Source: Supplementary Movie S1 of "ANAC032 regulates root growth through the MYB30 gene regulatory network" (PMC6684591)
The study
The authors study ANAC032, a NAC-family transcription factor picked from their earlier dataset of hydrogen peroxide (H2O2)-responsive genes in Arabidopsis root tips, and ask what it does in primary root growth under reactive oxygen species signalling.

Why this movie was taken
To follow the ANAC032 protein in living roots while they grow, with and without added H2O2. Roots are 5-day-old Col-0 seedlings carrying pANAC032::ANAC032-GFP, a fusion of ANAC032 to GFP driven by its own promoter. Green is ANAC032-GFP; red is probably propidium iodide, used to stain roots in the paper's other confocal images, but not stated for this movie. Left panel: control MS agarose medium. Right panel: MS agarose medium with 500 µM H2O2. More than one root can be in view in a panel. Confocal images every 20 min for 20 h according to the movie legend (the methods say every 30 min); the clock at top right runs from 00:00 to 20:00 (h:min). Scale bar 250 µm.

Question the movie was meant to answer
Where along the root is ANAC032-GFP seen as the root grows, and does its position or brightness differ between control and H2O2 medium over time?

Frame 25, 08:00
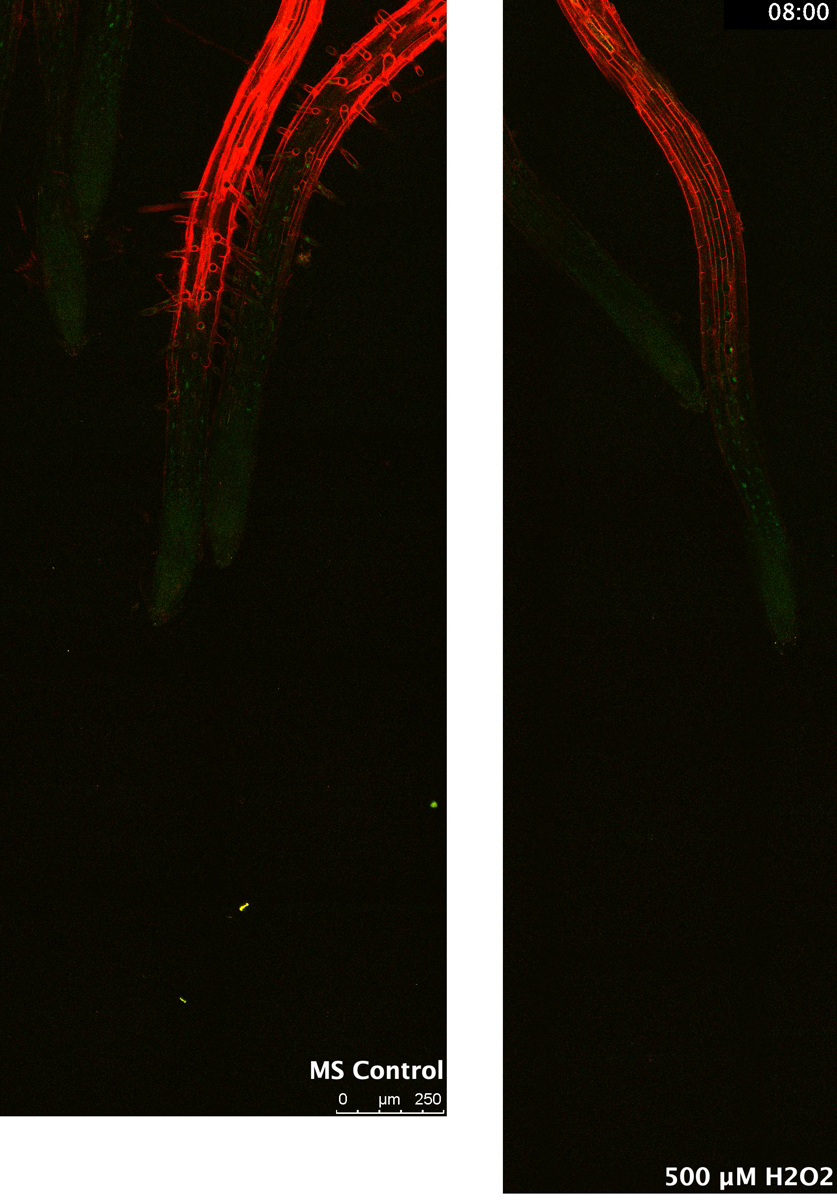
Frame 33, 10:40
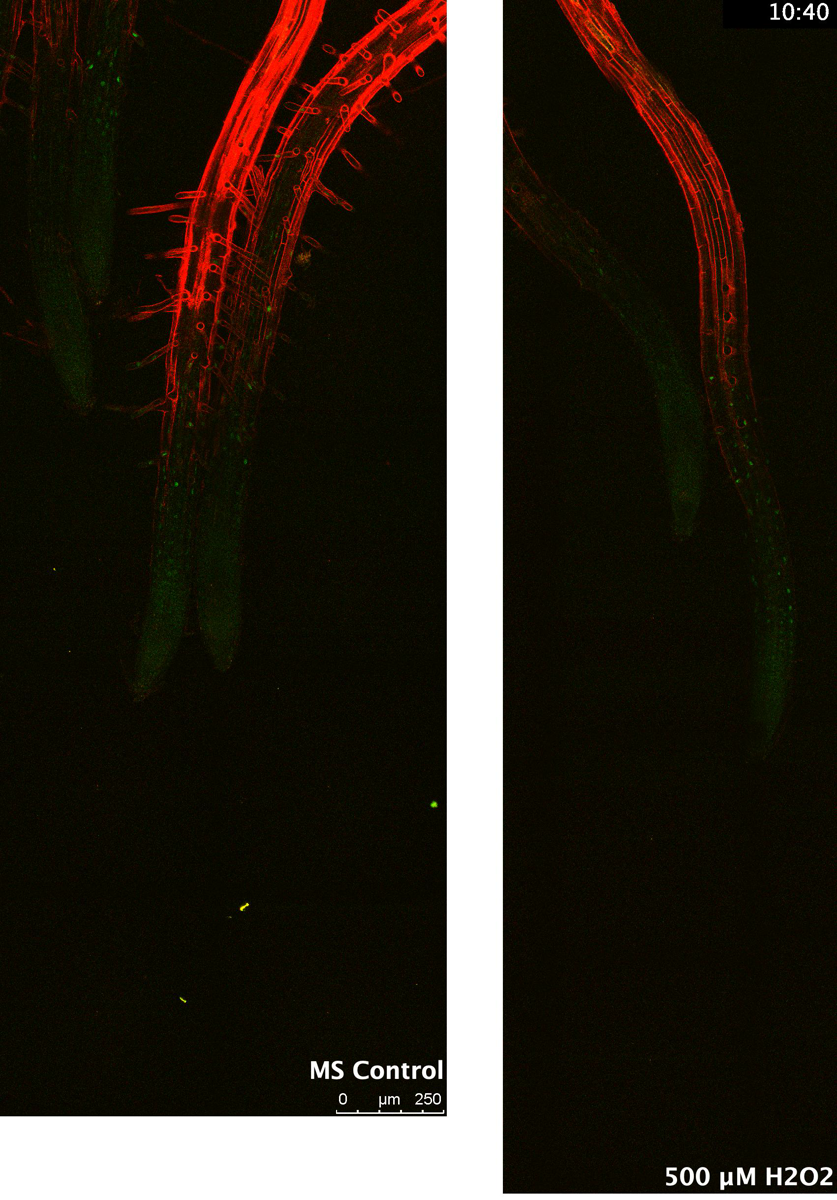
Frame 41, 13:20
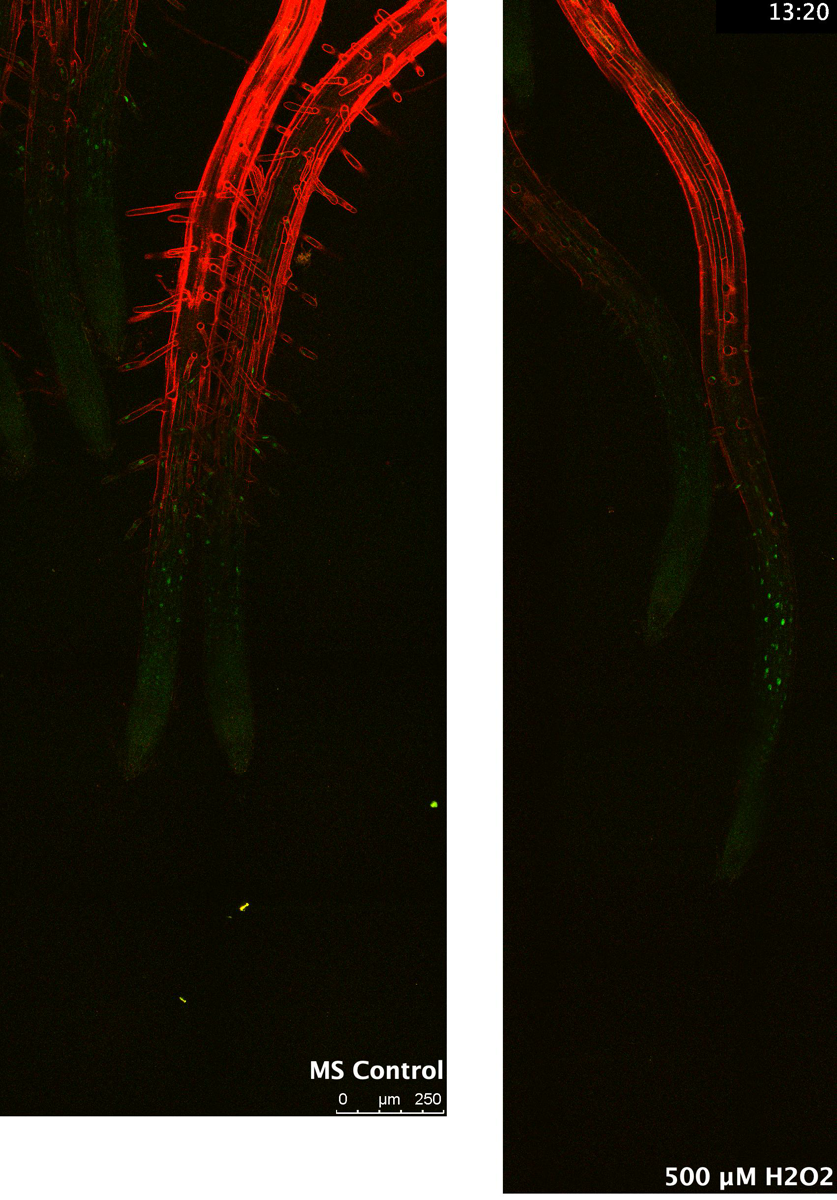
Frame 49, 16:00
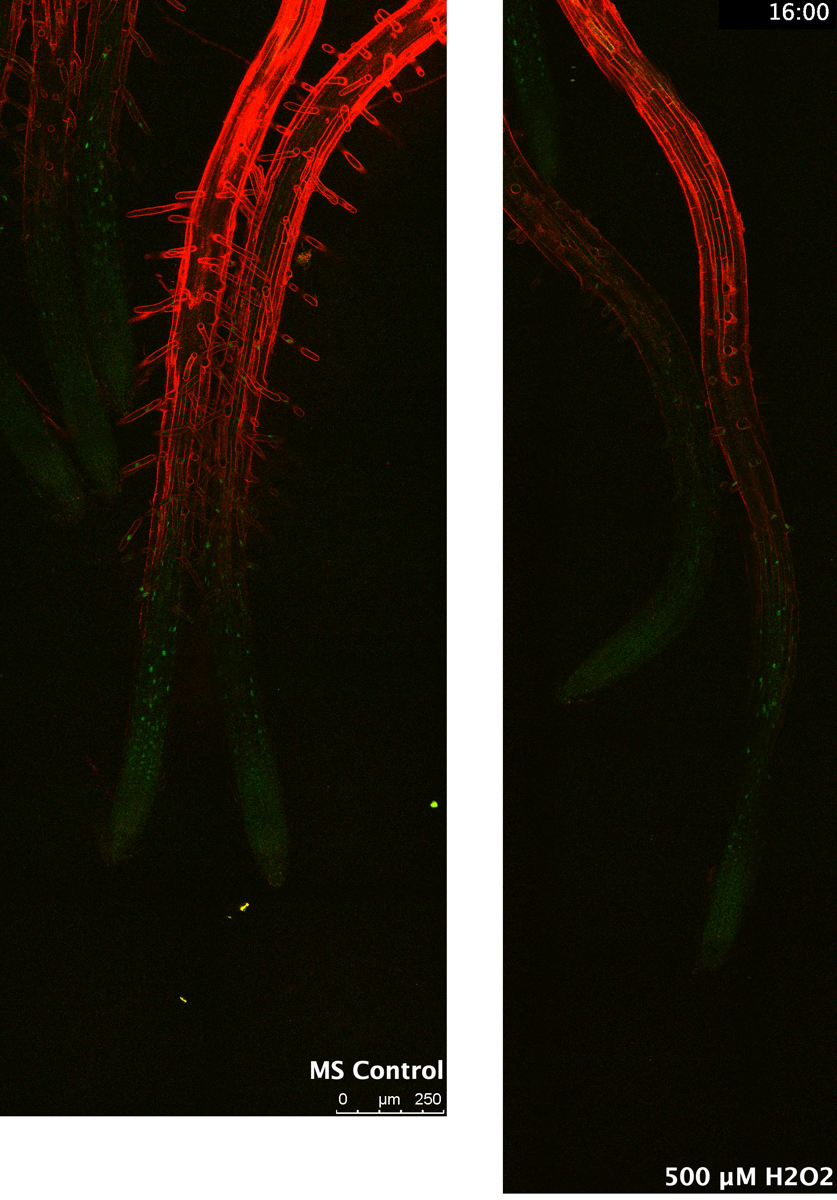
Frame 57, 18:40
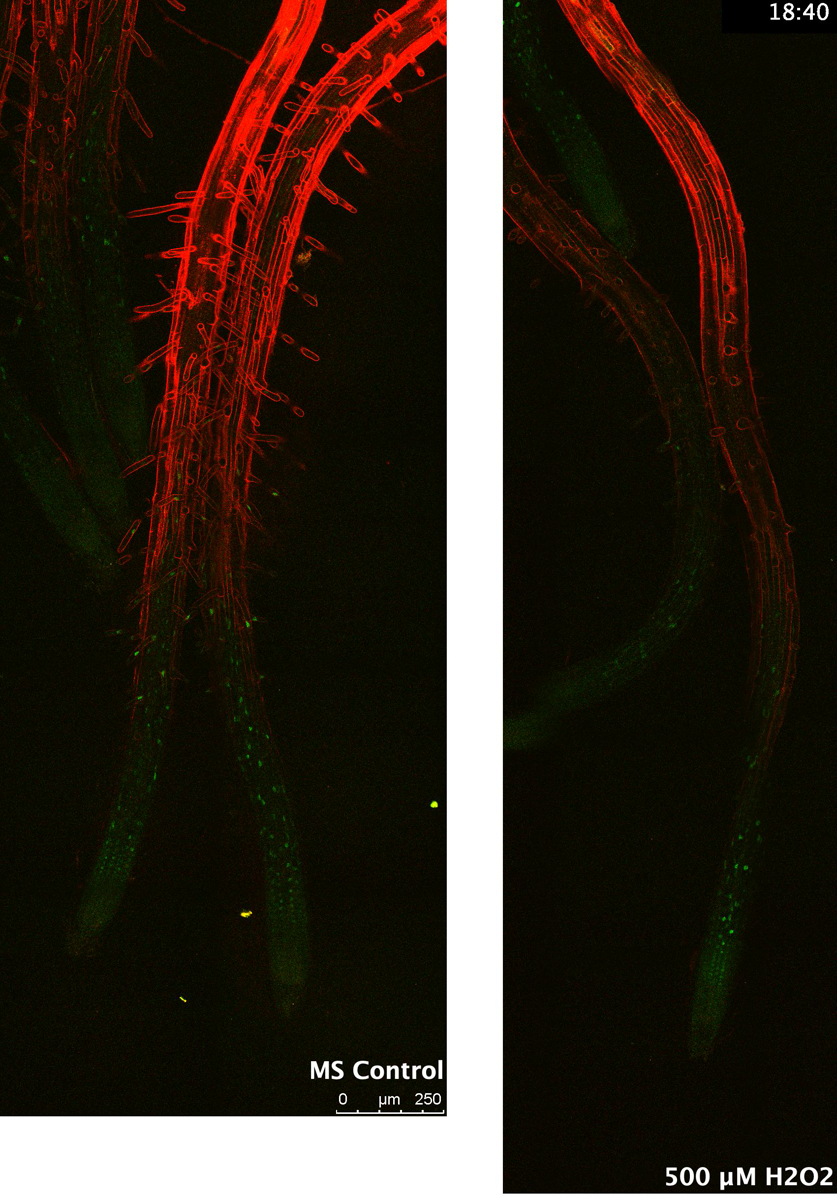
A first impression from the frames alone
ANAC032-GFP spots in young hairs disappear from the older hairs as new, younger hairs gain them. Between about 06:40 and 09:00, compact spots sit inside short hairs on the upper flank of the right control root. From about 11:20 those same hairs are empty outlines, while spots now lie in younger hairs nearer the tip. The spots are probably hair-cell nuclei, which are known to enter growing hairs. The notes describe spots in hairs. The new point is that the signal passes like a wave through the hair population, so a hair cell may hold ANAC032 only while its hair grows, later than its non-hair neighbours in the elongation zone. This would suggest a second, hair-specific window for a ROS-linked transcription factor. Autofluorescence, or nuclei leaving the optical section, could mimic it.

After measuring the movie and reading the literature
Stress-gene protein returns in older root hairs
In two unstressed plant roots, glowing spots of a stress-response protein, probably hair-cell nuclei, blink out of and back into view in hairs that looked empty, and in most measurable hairs are still seen hours after the hair is nearly full length, before slowly fading.

What cannot be tested comes first. The movie has no z-stack, nuclear marker, cell-type marker or GFP-free control. Calling the spots nuclei, their vanishing 'out of section' and their fading 'protein loss' is inference.

Spots do sit in young hairs, and the set of bright hairs moves down the root. In eight hairs of one control root they first appear from frame 15 to frame 38, far above background.

The statement that the older hairs then stay empty fails. In 8 of 8 hairs a spot comes back after a dark gap at 90% or more of its earlier brightness; this holds for 18 of 29 gaps, while 11 return dimmer. H2 shows a spot at 11:20, the very time named. Hairs blink independently (median correlation -0.04, 28 pairs), and in H5 and H6 the near and far parts of the hair never hold spots together. In L3 the spot trails the tip, turns and moves back. One nucleus moving through a thin section fits this, and such movement is known.

A slower loss is real in the images. Peak contrast falls from a median of about 78 to 35 by 8-12 h (p=0.016, eight hairs, two roots), less clearly by 4-8 h (p=0.055). H5 does not fall, and L4 falls early.

Is the signal limited to growth? Four hairs run out of the measuring box and cannot be judged. Of the other six, five keep spots for 3 h or more after 90% of final length by each of three outline measures. The sixth, H2, has one frame or none. The outline relies on a slowly brightening stain, so this is crude, but it speaks against a growth-only window.

Is it special to hairs? My earlier reading, that trunk and hairs fade together, needs narrowing. The trunk beside these hairs also rises and falls, but hair spots start about 1-3 h later and, in three of four, end about 1-2 h later. This could be a real hair delay, as the first reader suspected, or only stain hiding the older trunk; trunk cells cannot be typed.

The paper describes epidermal nuclear signal up to the maturation zone, never mentions root hairs, and plots only root tips for this reporter; Fig. 3 shows another construct. Searches found no ANAC032 report in hairs. The likely account is an ordinary extension: maturing epidermal nuclei, hairs included, carry ANAC032 and fade with age. A window limited to hair growth, as known for RSL4, is not supported.

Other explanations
1) First reader's window, GFP only while the hair grows (about 8%). For: the brightest phase overlaps growth; L4 and H2 lose most signal early; signal fades after 8 h. Against: 5 of 6 uncapped hairs keep spots for 3 h or more after near-full length by every outline measure. Growth itself is measured only in one section with a slowly brightening stain.
2) Hair-specific delay without growth dependence (about 15%). For: hair signal starts and mostly ends 1-3 h after the adjacent trunk. Against: trunk cells are not typed, trunk spots may include hair cells, stain hides the older trunk, four hairs only.
3) Autofluorescence or red bleed-through (about 3%). Against: spots travel in the hair and four of six checked lack extra red. No GFP-free control.
4) Whole-field focus drift or splicing (about 3%). Against: hairs blink independently; frame differences are smooth.
5) Fast expression pulses (about 3%). Against: recovery within 20 min in H5 is too fast for synthesis (established knowledge).
The late fade in particular could be protein decline, nuclei drifting deeper, or stain; these cannot be told apart here.

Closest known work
Nearest: PMC6684591 (source, opened): same fusion, epidermal nuclear signal up to the maturation zone. Left as new: it is in hairs, returns after dark gaps, and outlasts near-full length in 5 of 6 measurable hairs.
PMC13596882 (opened, passages): nucleus follows the elongating hair tip; same movement, no ANAC032.
PMC11178823 (opened, passages): nucleus speed matches tip speed, can go backward; explains the tracks, no ANAC032.
PMC13200780 (opened, passages): cites nuclear movement in mature root hairs needing WIT-WIP-SUN and myosin XI-i; explains motion after growth.
PMC5818008 (opened, passages): GTL1-GFP and DF1-GFP broad along the root and in expanding hairs; other factors, limit hair growth.
PMC5111604 (opened, passages): hair length set by duration of RSL4 protein; the kind of window the first reader proposed, different factor.
PMC5063858 (opened, passages): ANAC032 promoter active in seedling roots; no hairs in passages read.

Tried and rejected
L1 tracking failed, so it is not used. Short boxes capped H1's length; longer boxes still cap H1, H4, L2 and L3, so these four are left out of the length count. One script stopped with an error and was rerun. The lower outline cut-off gave noisy tips in several hairs, so two cut-offs and a red-only outline are all reported. L5 and the H2O2 hair X1 were poorly boxed; neither was used. Late frames of L2 and L3 are crossed by another root. My first statement that the trunk fades in the same window was too strong: hairs run somewhat later. Hair against non-hair onset cannot be tested, as trunk cells cannot be typed.

